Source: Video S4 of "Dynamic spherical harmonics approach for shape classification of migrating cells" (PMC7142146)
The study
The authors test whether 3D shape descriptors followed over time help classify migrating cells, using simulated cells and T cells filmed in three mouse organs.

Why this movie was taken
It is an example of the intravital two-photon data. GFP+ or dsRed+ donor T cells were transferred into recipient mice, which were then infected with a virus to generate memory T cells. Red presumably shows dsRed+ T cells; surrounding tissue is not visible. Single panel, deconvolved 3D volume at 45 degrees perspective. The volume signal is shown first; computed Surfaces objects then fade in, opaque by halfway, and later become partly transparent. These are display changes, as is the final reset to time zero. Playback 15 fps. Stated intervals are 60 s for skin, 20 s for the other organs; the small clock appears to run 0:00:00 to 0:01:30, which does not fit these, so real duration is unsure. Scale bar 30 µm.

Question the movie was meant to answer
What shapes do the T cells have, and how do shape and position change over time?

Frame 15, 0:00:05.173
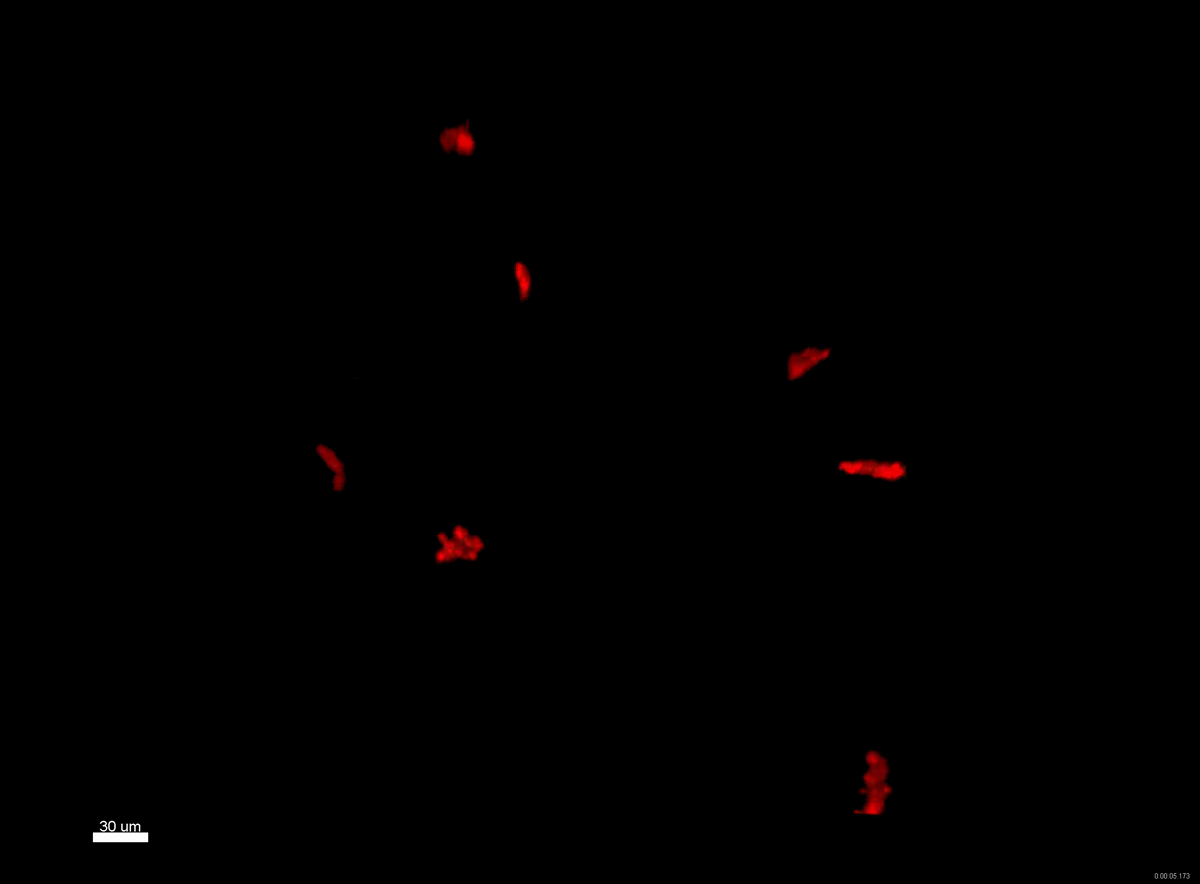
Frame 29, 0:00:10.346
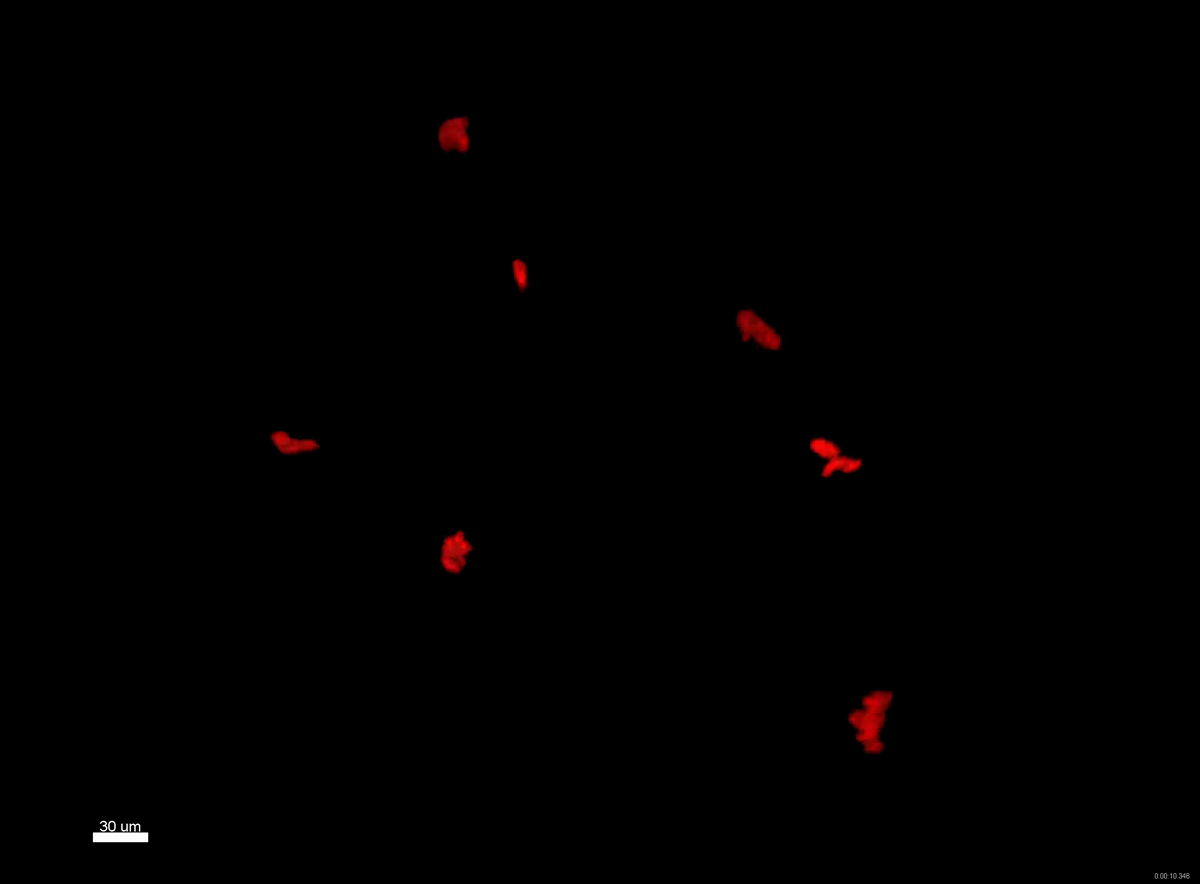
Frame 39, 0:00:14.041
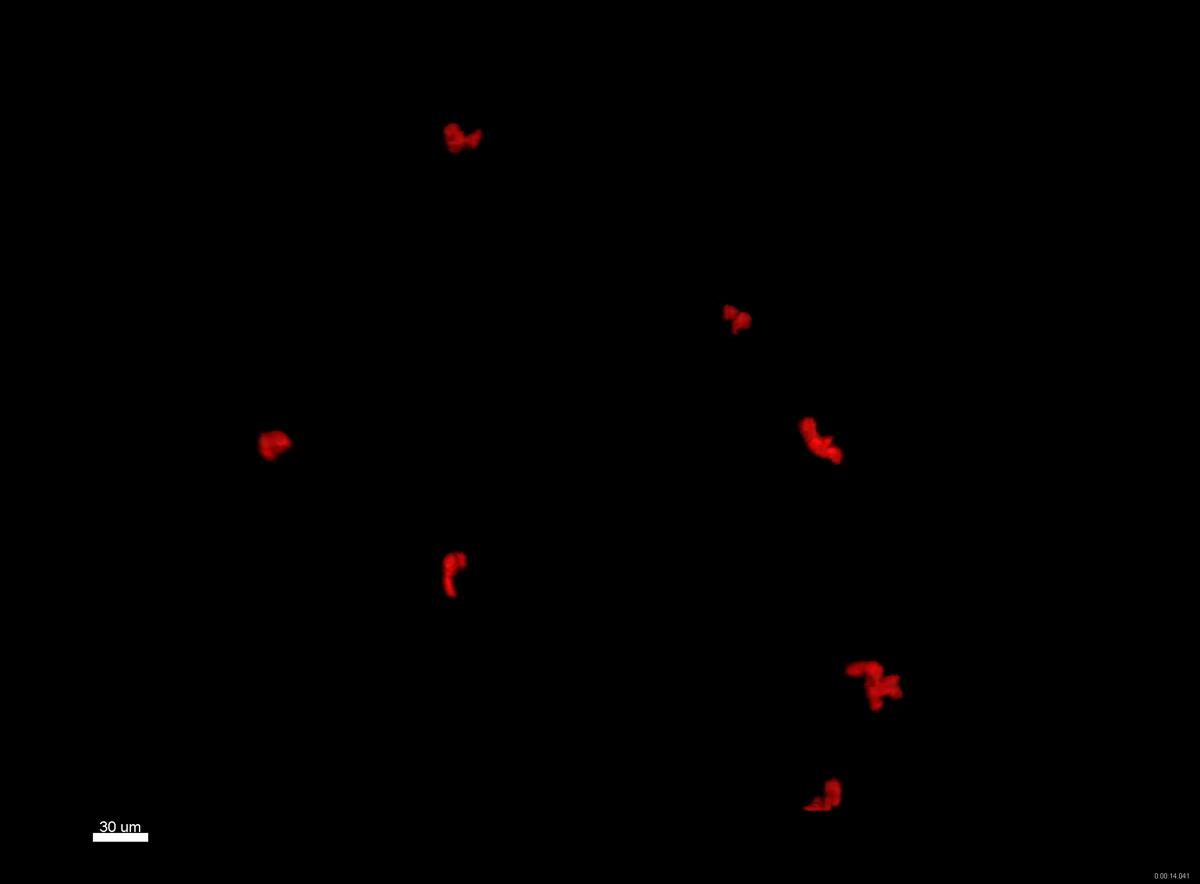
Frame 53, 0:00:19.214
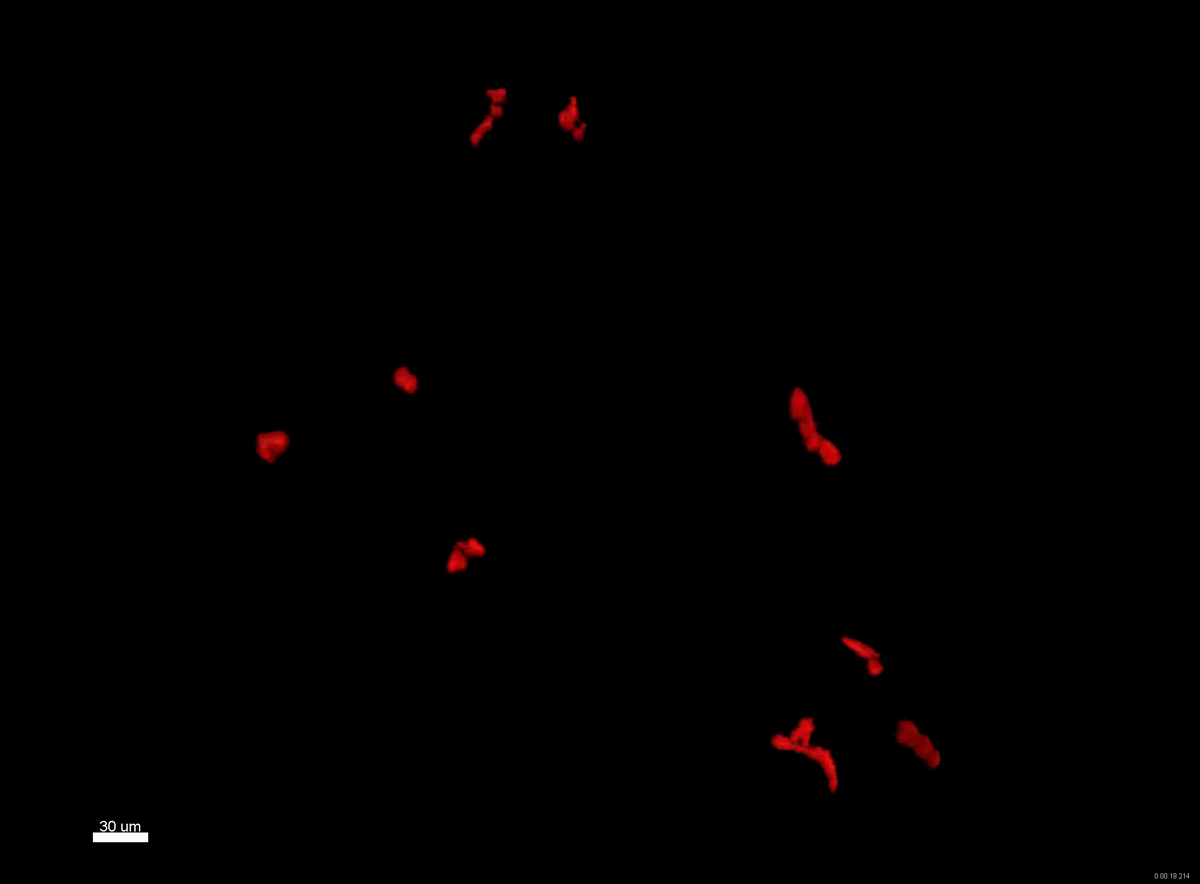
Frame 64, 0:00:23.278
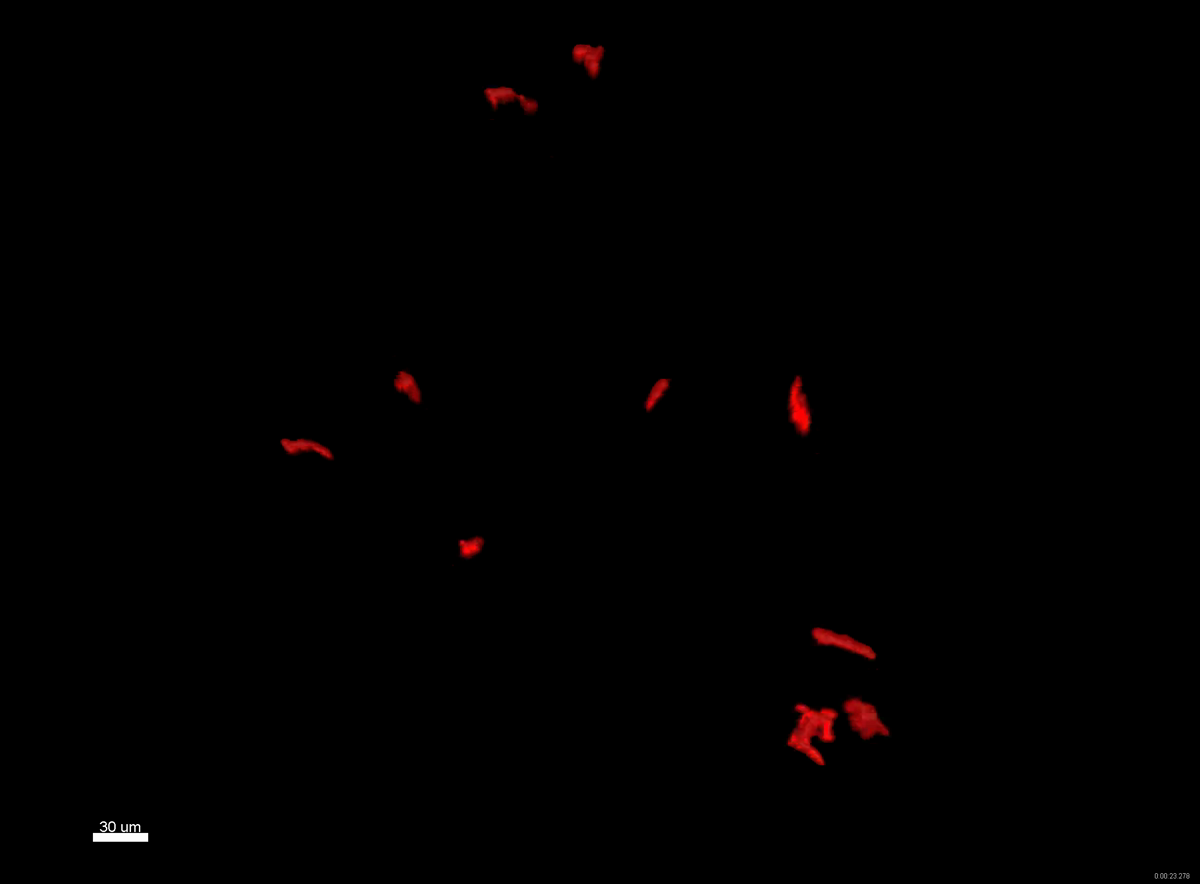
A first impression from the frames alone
One small region repeatedly holds many-armed cells, before and after an apparent exit. Seen: a cell has several short arms here at 14-15 and 21, then narrows, shifts and disappears after about frame 69. A cell appears at almost the same vanishing place by 103, moves back the other way through 107-121, and is many-armed again at the original site at 123-136. Even a hooked form near the old hooked position recurs at 115. Inference: the same cell probably dipped out of the volume and retraced its route, and local tissue, such as a junction of gaps or a macrophage, provokes branching. If it is a second cell, the case for a place that induces branching is stronger.

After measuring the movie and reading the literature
A gland T cell apparently retraces its route
In a mouse salivary gland, a many-armed T cell leaves view and about four minutes later a T cell comes back along the same short route in reverse and is many-armed again at the same spot, but the film does not show that this spot causes cells to branch.

The test that matters most for the reader's idea came out against it: nothing shows that this spot makes cells branch. Arm number recurs at revisited places mainly when the same cell returns; between different cells it is not significant (p 0.065, and 0.24 without this site). At matched area the site cell's outlines are no more alike at a revisited place than elsewhere (0.60 against 0.60), and it is simply larger in view there. Macrophages, gaps and depth cannot be seen, so cause is untested.

What is seen is one striking event. The film is salivary gland, not skin: frame 1 is the SMG panel of Fig. 2c, and 90 volumes at 20 s make 30 min. A cell left of centre is many-armed near frame 15, hooked at 39, then slides away, shrinks and is gone after 69. About 4 min later a cell emerges 2 um from that point and goes back: hooked at 115-118, many-armed at 123-134. Its path lies a median 1.3 px from the outgoing one, and the best outgoing matches run almost strictly backwards in time. From frame 136 a second cell's outline merges with it.

Identity across the gap cannot be shown. One cell returning is the likeliest reading because retracing does occur here: 1 of 7 long tracks, the neighbour to the left, goes out and back twice on a curved track about 40 um long, with a cycle near 11 min. While moving, its centred outline matches itself at the same place in the opposite direction (0.72) as well as in the same direction (0.73), against 0.44 elsewhere. The other cells do not share this movement: leave-one-out correlation is 0.05, and their common shift was -6 to -11 px during journeys of about 60 px in alternating directions.

More widely, a cell's outline is more like itself at revisited places in 4 of 6 testable gland tracks and 2 of 4 skin tracks. Confining tissue would do that, but so would a cell keeping its own habit; different cells at one place were not compared for outline.

The figures viewed (2, 7, S11) and text read show no retracing. The nearest paper opened, a review of resident T cells, already describes gland T cells fitting their shape to channels and pushing several protrusions into gaps. What is left is a small case: one shuttling cell and one apparent return. A deeper volume with macrophages and epithelium labelled, comparing outlines of different cells at the same place, would decide.

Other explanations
1. A second cell used the same corridor (about 25%). For: another cell enters the site from t50, so routes are shared; closeness of vanish and reappear points is weak alone, as 6 of 329 pairs lie within 5 px, several of them tracker breaks. Against: exact reverse order.
2. Sample or focus movement re-slicing a still cell (about 5%). For: gradual shrinkage at exit; an earlier 0.45 correlation of track 6 with common motion. Against: leaving track 6 out gives 0.05 in x and 0.18 in y (circular-shift 95% for x 0.23), and the others' common x motion during its four journeys was -11, -9, -6, -9 px while it moved -64, +60, -61, +57. Drift was corrected at acquisition. This tests track 6, not the site cell directly.
3. A local cue that makes any cell branch at this spot (about 7%). For: arm number at revisits correlates 0.29 after correcting for area and time (null 95% 0.24, p 0.003); the reader saw arms on both visits. Against: different-cell pairs 0.23, p 0.065, and 0.14, p 0.24 without the site; before t50 p 0.085. Many-armed cells occur elsewhere.
4. Switch from volume to Surfaces display sharpens later arms; the first episode is in the volume view, so it cannot explain both.

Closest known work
PMC7917134 (opened), a review: gland resident CD8 T cells change shape continuously in microchannels, push several protrusions into gaps, macrophages help make space, and traffic into and out of epithelium is bidirectional. What is left as new: one cell followed out and back twice, and one apparent re-entry along the same route in reverse. The primary study it cites (ref 83) was not found and not read, so it may show this.
PMC12757058 (opened): branched macrophages and endothelial cells on hexagonal networks; arms compete and can trap cells at junctions. Differs: in vitro, other cells.
PMC7265309 and PMC12307229 (search openings only): protrusion retraction and path choice in confined leukocytes.

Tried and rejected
Backward playback: rejected. Common drift as cause of track 6's shuttling: rejected. Branching hotspot across cells: not significant. My first claim that place sets the site cell's outlines: withdrawn after the matched-area test gave no difference. Place-linked outline as special to gland: rejected, 2 of 4 testable skin tracks show it too (tracks 2 and 3; tracks 6 and 7 p 0.25 and 0.053). Autocorrelation peaks in skin and lymph node: not accepted as shuttling.

